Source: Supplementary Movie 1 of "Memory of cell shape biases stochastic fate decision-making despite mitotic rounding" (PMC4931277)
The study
The authors film V2 neural progenitor cells in the developing spinal cord of living zebrafish embryos, measure their shapes, and ask whether the shape of a progenitor is related to the fates of its daughter cells (V2a or V2b).

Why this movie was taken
It is the overview recording of the reporter line used for live imaging, before single cells are followed. The embryo is TgBAC(vsx1:GFP), with no other treatment described: GFP under vsx1 control labels V2 progenitors and their daughter cells (shown in grey, one channel). Single panel, dorsal view of the neural tube from the 3rd to the 8th somite level, anterior to the left. Embryos were mounted in agarose at about the 14-somite stage (16 h post fertilization), with tricaine to stop movements, and kept at 25 °C. Confocal z-stacks were taken with a 20x objective every 5 min for about 10 h; the file has 120 frames. No clock or scale bar is visible in the frames supplied, and the scale is not stated.

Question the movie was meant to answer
Where and when are vsx1:GFP cells seen in this stretch of neural tube, and what do they do over the recording?

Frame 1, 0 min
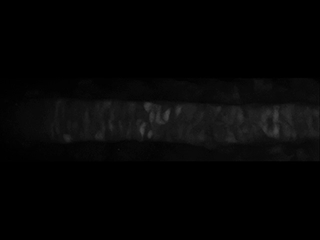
The zebrafish neural tube here is a thin neuroepithelium whose progenitors stretch from the apical midline to the basal surface at the tube's lateral edge. In a ventral domain on each side, V2 progenitors switch on vsx1 late, before what is usually their last division. Other work shows that each typically yields one V2a neuron (excitatory) and one V2b neuron (inhibitory), with Delta-Notch signalling between the sisters separating the fates. GFP passes to both daughters, so it marks the lineage but cannot tell V2a from V2b. The study asks whether the mother's shape relates to those fates; this overview shows when and where such cells appear.

V2 production seems to be just beginning. Only a few cells on both sides stand out, mainly in a mid-length cluster, while others are weak. Some are narrow and elongated across the tube, as expected of epithelial progenitors; others are compact and lie near the lateral edge, and could be rounded progenitors or early daughters. More posteriorly, weakly labelled cells or processes surround an unlabelled gap, but their boundaries are unresolved. Because GFP needs time to accumulate, dim cells have probably activated vsx1 recently. The faint signal throughout the tube could be low expression, GFP left from earlier expression, or background. One frame cannot reveal divisions.

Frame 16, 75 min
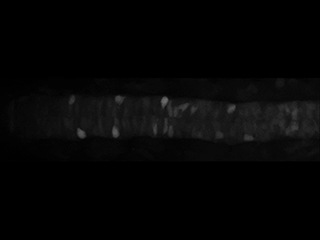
V2 cells are switching on the reporter more strongly at scattered sites along both sides. Several faint cells already at the lateral edge brighten steadily without visibly dividing, supporting the earlier reading of recent vsx1 activation. Their bodies remain lateral, and several become teardrop-shaped, tapering toward the midline, perhaps where an apical process remains or is being withdrawn. These could be progenitors approaching division away from the apical surface, as described for vsx1 cells elsewhere, or young neurons.

The mid-length cluster behaves differently: its weakly labelled columnar cells divide near the apical midline. One is round at 15 min and two bodies side by side by 25 min. A second is round at 25–30 min and forms two spheres flanking the midline at 35 min; the sister on the far side becomes a slender cell spanning that half by 40–50 min. A fainter cell there also shows two small bodies at 35 min, and a dim cell farther back divides across the midline at 20–30 min. Such mirror-image, midline-crossing divisions are known from the zebrafish neural rod (PMC2791883). The cluster stays dim and re-elongates, so these are probably neuroepithelial progenitors. Other work finds no vsx1:GFP in apical progenitors (PMC5356445), so their weak signal is unexplained.

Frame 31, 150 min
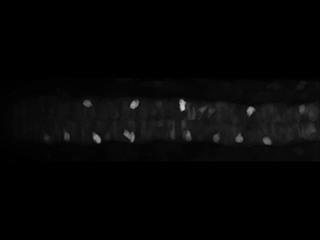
V2 progenitors are now completing divisions at the lateral edge, far from the apical midline. On one side, an anterior cell rounds up at 90 min and is two similar-sized cells by 100 min. Its neighbour loses its midline-directed taper, is round at 105–110 min and has split by 115 min. Across the tube, one cell rounds at about 95 min and shows a second lobe by 115–120 min; the brightest cell is round at 115–125 min and two-lobed by 130 min; and the most anterior has rounded by 135–145 min. The teardrop cells that did this were therefore progenitors. Rounding with loss of the taper fits mitosis after apical withdrawal, as reported for spinal vsx1 progenitors (PMC5356445).

Beside the mid-length cluster, a slender weak cell shifts its body to the lateral edge between about 80 and 110 min, rounds, and brightens steeply from about 120 min without a resolved split. A columnar cell can thus detach apically and then become strongly labelled.

Daughters retain GFP and stay in contact, rapidly elongating against each other. Such contact would permit Delta-Notch signalling between sisters, but fate is not visible here. Division axes vary from oblique to nearly mediolateral. More lateral cells brighten in place, so V2 production is asynchronous. The shared posterior shift suggests tissue growth or drift rather than individual migration.

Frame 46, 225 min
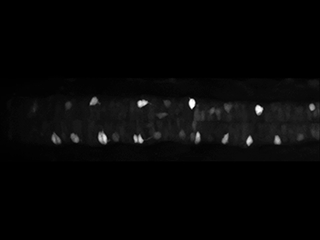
V2 progenitors keep dividing at the lateral edge while earlier pairs begin to differentiate. Across the tube's two sides at least five splits fall in this interval. An anterior cell that had rounded is two-lobed by 155–160 min. In the posterior half, a weakly labelled progenitor is round at 165–170 min and two separate spheres at 175 min; the daughters flatten together into one compact outline by 190 min. Two cells behind it on the same side round and then show a second lobe, at about 170–180 and 190 min. Opposite, a brighter cell is fully round at 180–190 min, two spheres along the body axis at 195 min and compact again by 210 min. Division is therefore brief, and sisters re-adhere within about 15 min. The brightest pair similarly merges into one teardrop, so later single outlines may hide two overlapping sisters. The most anterior cell on one side also resolves into an apparent pair.

From about 175 min, one older pair bears a thin posterior-directed process, and by 225 min another process lies beside a pair on the opposite side. These are probably early axons, since both V2a and V2b neurons project posteriorly, but neither fate nor owner is certain. New faint cells between bright ones show that vsx1 activation continues.

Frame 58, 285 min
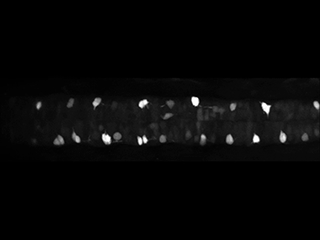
V2 sister cells are moving into neuronal differentiation, reshaping constantly, while newer progenitors enter mitosis. In a bright posterior group, one compact outline opens by 255 min into two adjoining bodies, then closes again, as expected of hidden sisters. One puts out a thin midline-directed process at 265 min that is much shorter 10 min later, so this is probably exploratory protrusion rather than a stable axon. A cell across the tube likewise elongates toward the midline, then broadens without visibly dividing.

Three dim lateral cells round up. An anterior one is round at 235–240 min, then elongated and faintly two-lobed by 255–275 min. One behind the brightest mid-length cell loses its midline-directed taper, is round at 245–255 min, and is smaller and brighter at 260 min, so it has probably divided with its daughters overlapping. A third, beside an axon-bearing pair, is round at 275–285 min.

Longer posterior-directed processes suggest axon growth: by 285 min one appears behind the brightest mid-length cell, after only short fragments, and others run along the opposite edge. A dim cell lying between midline and edge has a teardrop body trailing a thin posterior process and brightens without rounding, probably a young neuron. Owners are not always clear, and V2a/V2b fate remains invisible. The most anterior faint cell also brightens into a compact body.

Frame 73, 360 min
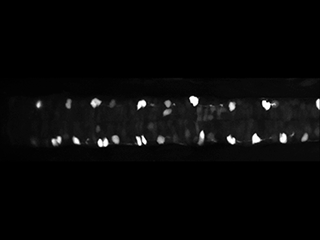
V2 progenitors are still dividing while older sisters rearrange and extend axons. The dim cell beside the axon-bearing pair, round at 285 min, is two round bodies at 290 min; they flatten into one oval outline by 305 min. Across the tube, a fainter cell behind an anterior pair rounds at 310–320 min, is two-lobed across the tube's width at 325 min and is a single oval by about 350 min. Two other dim cells round at 300–315 min and then become smaller without a resolved split; their daughters may lie one above the other. Lateral V2 mitosis therefore continues in weakly labelled cells.

A bright anterior outline tapers toward the midline at 300 min, then opens by 320 min into two slender, parallel bodies, shorter and plumper by 360 min. It never became spherical first, so these are probably overlapping sisters separating. The most anterior pair on that side opens and closes in the same way at 335–360 min.

Thin posterior-directed processes become more extensive along both edges, and a forked tip reaching the bright pair's side by about 320 min resembles a growth cone. From about 320 min another thin process at the posterior end, lateral to the cell bodies, advances anteriorly, opposite to the other axons.

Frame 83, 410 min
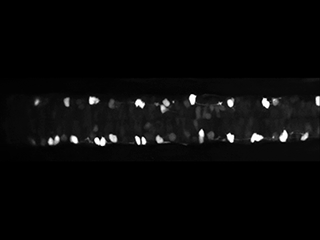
V2 sister neurons are mainly growing axons and reshaping, but new pairs are still being born. An anterior faint cell, barely visible at about 385 min, is round at 395–405 min and two separate round bodies at 410 min, so it divides soon after becoming detectable. A brighter cell in mid-length on the opposite side is also round by 400–410 min.

Behind the brightest mid-length pair, the broken process becomes a continuous posterior strand by 375 min, and by 410 min it ends in a bright, star-shaped tip just short of the next V2 pair, very likely a growth cone. From 405 min that next pair shows a short spike on its far side. The finer strand lateral to the tract is an axon growing the other way: its tip moves steadily anteriorly from the posterior end and by 410 min arches toward the brightest cell. V2a and V2b axons mostly descend, although some zebrafish V2a neurons also have an ascending branch (PMC6744451), so its owner is uncertain.

A triangular, axon-bearing outline in the posterior half stretches toward its axon from about 385 min, opening a notch on its basal side, probably two overlapping sisters sliding apart. Across the tube, a process links successive V2 cells, suggesting a shared longitudinal path. Faint lateral cells still brighten.

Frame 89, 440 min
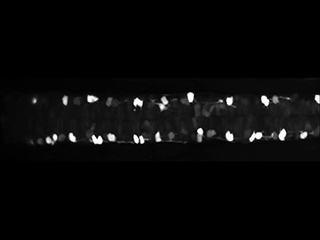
V2 neurons are extending axons along the lateral tract while progenitors still divide. On one side in mid-length, a cell that is round at 410–425 min becomes two-lobed along the body axis by 435 min, with no midline-directed taper, so this is very probably another lateral mitosis. The anterior faint pair born at 410 min stays in contact.

The star-shaped tip behind the brightest mid-length cell narrows and comes close to the next pair by about 415–425 min, but its bright end stays on the near side. The thin process on that pair's far side began before the tip came that close and keeps lengthening, so it is probably the pair's own axon. The anteriorly growing axon passes lateral to the brightest cell at about 420–430 min and continues forward.

On the opposite side anteriorly, a branched tip with spread filopodia-like arms at 410–415 min shrinks to a small bright knob against a two-lobed pair by 425 min, so this is probably a growth cone changing shape at contact. Another posterior process lengthens clearly from about 425–430 min. The triangular outline in the posterior half has now opened into two adjoining bodies, supporting sisters sliding apart. Beside the anterior pair a faint cell brightens slowly, consistent with continuing vsx1 activation.

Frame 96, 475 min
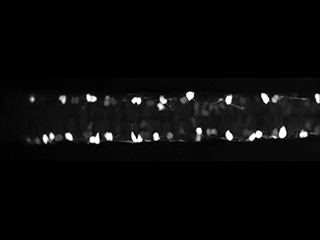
V2 neurons are chiefly lengthening their axons. The process on the far side of the pair approached by the mid-length growth cone grows steadily backward and slightly toward the midline. The growth cone itself stays bright on the near side of that pair, so the lengthening process is probably the pair's own axon and the arriving cone has paused. Farther back on the same side, another axon more than doubles its visible length along a straighter lateral course. Lateral to the cell bodies, the anteriorly growing axon advances steadily past several more V2 cells.

Cell bodies still send out brief midline-directed protrusions. A large posterior cell across the tube shows a thin spike at 455–460 min that has almost gone by 465–470 min, whereas one sister of an anterior pair sharpens toward the midline by 475 min. Such speed suggests actin-based exploration.

V2 production continues. In the posterior half a dim cell rounds at 465–470 min and shows two adjoining bodies at 475 min, probably a lateral division, although a bright neighbour partly covers it. The mid-length pair that became two-lobed at about 435 min now separates into two clear bodies. Anteriorly, a single bright outline gains a second lobe from 450 min without rounding, so probably overlapping sisters are shifting apart. Some weakly labelled cells persist without obvious brightening.

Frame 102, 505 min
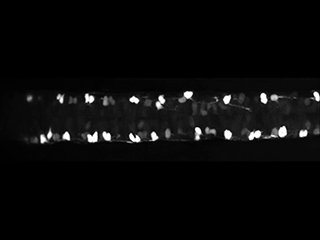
V2 neurons continue axon growth while cell bodies extend and withdraw midline-directed processes, and the last faint progenitors go on dividing. In an anterior pair, the sister that was sharpening at 475 min extends a long spike by 480–485 min, then shortens and broadens until, by 505 min, it and its partner form a nearly symmetrical V. Extension took minutes and withdrawal about 20, which fits transient exploration. A neighbouring pair farther forward differs: one body narrows toward the midline from about 480 min and stays tapered.

Across the tube, a faint fragment on the midline side of a bright pair moves steadily laterally and reaches its base by about 500 min, probably the tip of a retracting process whose shaft is too thin to see. From 495 min, a small process appears behind the same pair and advances to the next weak cell by 505 min, probably a growth cone.

The mid-length axon angled toward the midline lengthens steadily, and the forked cone in front of its pair still does not pass. The posterior dim cell that doubled at 475 min remains two adjoining bodies. On the opposite side two more dim cells are round, one at 490–500 min that begins to elongate at 505 min, the other at 495–505 min; both are probably in mitosis.

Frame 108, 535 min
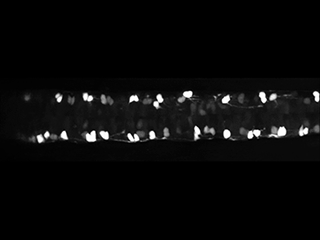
V2 progenitors complete further lateral divisions while neurons steer their axons. On one side, the dim cell that was round until 500 min is two-lobed across the tube's width at 510 min. Farther forward, another dim cell is round at 510 min and two clear spheres lying along the body axis at 515 min, pressed together again by 525 min. Across the tube, an anterior faint cell shows a cleft from about 510 min and two lobes by 525–530 min, probably a third. Weakly labelled cells thus include late V2 progenitors.

The mid-length axon that had angled toward the midline advances with a briefly forked tip at 515 min, then bends so that its end runs parallel to the body axis by 525–535 min. This growth cone has probably turned into a longitudinal course, although local cues cannot be seen. On the opposite side, the process behind an anterior bright cell points toward the midline at about 520 min, then slants backward and lengthens toward the next pair by 535 min, perhaps an axon. A second thin axon enters from the posterior end and grows anteriorly along the lateral edge from about 510 min.

A posterior pair extends a thin midline-directed spike by 515–520 min and loses most of it by 535 min, again fitting exploration. The tapered anterior body also shortens and rounds from 510–515 min, so its taper was transient too.

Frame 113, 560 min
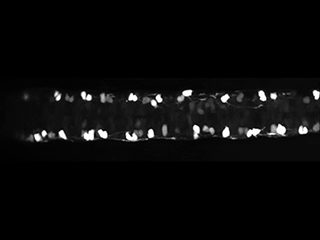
V2 neurons continue pathfinding while sister bodies loosen and reshape. The mid-length axon that had turned parallel to the body axis now bends its tip laterally, toward the next V2 pair, by 555–560 min. Its midline-ward detour may therefore be temporary, with the growth cone rejoining the lateral tract, although the guidance cues are invisible. On the same side, the second anteriorly growing axon advances along the lateral edge past the next two V2 pairs. Across the tube, the slanting process loses its bright midline-side tip by about 545 min, but thin strands still run toward the next pair, so a branch may have been pruned while the shaft persisted.

In an anterior pair, one sister's faint midline-directed process lengthens at 540 min, is almost gone by 545 min, and the body rounds. Opposite, the outline formed by the cell that divided at 290 min opens a notch from about 550 min, showing its two sisters shifting apart. The weakly labelled mid-length cell is two-lobed at 535–550 min and then one narrow outline stretched toward the midline by 560 min, so it probably also contains two overlapping sisters rather than one progenitor. I see no clear mitosis.

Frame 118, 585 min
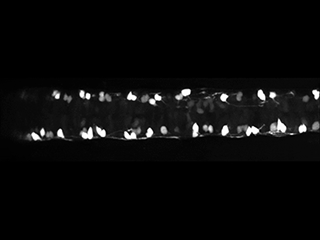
V2 neurons continue pathfinding. The mid-length growth cone that had bent laterally reaches the midline side of the next pair by about 570–575 min, supporting its return toward the lateral tract, and a thin strand just beyond by 585 min may be its advancing tip. A second bright fragment stays at the bend from 580 min, perhaps a branch or a following axon. The neighbouring cell lengthens a process slanting backward and toward the midline until about 580 min; it may be an emerging axon or another transient protrusion.

Across the tube, a bright posterior cell forms a sharp midline-directed spike within 10 min, longest at 575–580 min, then shortening. Meanwhile its basal side notches, so hidden sisters may be shifting, though one changing soma is possible. An anterior cell also sharpens toward the midline.

The weakly labelled mid-length outline that had elongated rounds up by 580 min without splitting. Because it was two-lobed at 535–550 min, this is more likely two sisters overlapping again than a late progenitor entering mitosis.

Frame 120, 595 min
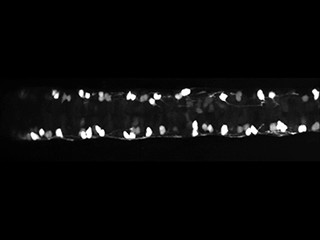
V2 neurons end the recording still extending axons, while their midline-directed protrusions prove transient again. The sharp spike on the bright posterior cell shortens to a blunt corner by 595 min, and an anterior cell sharpens briefly at 590 min before blunting.

Axon growth is steadier. Along the same edge, the tip of the mid-length tract creeps backward past the weakly labelled cell. Across the tube, a short process extends from a cell toward the next pair, and farther back an axon's broad tip becomes a thinner, longer strand, probably a growth cone resuming advance. The growth cone that had detoured toward the midline shows no clear further progress.

The weakly labelled cell that had rounded is oval again and unsplit, so a late mitosis is not supported; it was probably reshaping. Dim cells remain, so the lineage is still at mixed stages along both sides, but the reporter leaves V2a/V2b fate unresolved.

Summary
V2 progenitors switch on vsx1 in the ventral neuroepithelium, divide at the lateral edge, and pass GFP to both daughters. Elsewhere, Delta-Notch signalling between sisters is known to separate V2a from V2b. At 0 min only a few cells stand out, mostly a mid-length cluster of weak columnar cells that divide near or across the apical midline at 15–35 min; most of this cluster stays dim and columnar to the end, so it is probably ordinary neuroepithelium. The bright lineage arises differently. Faint cells at the lateral edges brighten, lose any midline-directed taper, round and split there, with about nine divisions between about 90 and 200 min and others through 525 min, the later ones in weakly labelled cells between older pairs. Sisters re-adhere into one outline within about 15 min and later slide apart. Probable axons appear from about 175 min and form longitudinal tracts, most growing posteriorly; two along one lateral edge grow anteriorly. Cell bodies meanwhile make short-lived midline-directed protrusions.

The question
The movie answers it largely. Sparse, weak cells at 0 min become two bilateral rows along nearly the whole stretch by 225 min, denser and brighter by 440 and 595 min. Activation is staggered, with new cells filling gaps between older ones and no obvious anterior-to-posterior wave. Other work on vsx1:GFP found that neighbouring pairs rarely differentiate close together in time and space, and proposed Delta-bearing basal protrusions as the cause (PMC6584357); the filling-in here fits, but signalling is not visible. Lateral divisions are best shown at 100, 115, 130, 175, 195, 290, 325, 410, 510 and 515 min, with good cases at about 435 and 475 min. Less certain are splits hidden in depth, axon ownership and the final cell count. Fate, and any link to progenitor shape, cannot be read from this reporter.

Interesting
First, weak midline cells and bright lateral cells divide in different places. Published work reports vsx1:GFP only in non-apical progenitors and their progeny (PMC5356445), so midline-dividing cells may show only low or background signal. Yet one slender cell beside the cluster moved to the lateral edge and became bright at about 80–150 min. I am confident of both division sites, not of the lineage between them. Mosaic membrane labelling with an apical marker would test this.

Second, sisters extend midline-directed spikes that grow and withdraw within about 5–30 min, even after probable axons appear. They could sample neighbours or be remnants of apical processes. The transience is well supported; the function is a guess. Live actin and Notch reporters, with local actin disruption, could test it.

Third, one axon tip travels anteriorly along the lateral edge at a steady pace, crossing about two thirds of the imaged stretch between roughly 320 and 520 min, and a second follows from about 510 min. V2a and V2b axons mainly descend, but some zebrafish V2a neurons have an ascending branch (PMC6744451); another cell type with weak reporter activity is also possible. The direction is certain, the owner is not. Photoconverting single cells behind this field and tracing their axons would identify it.

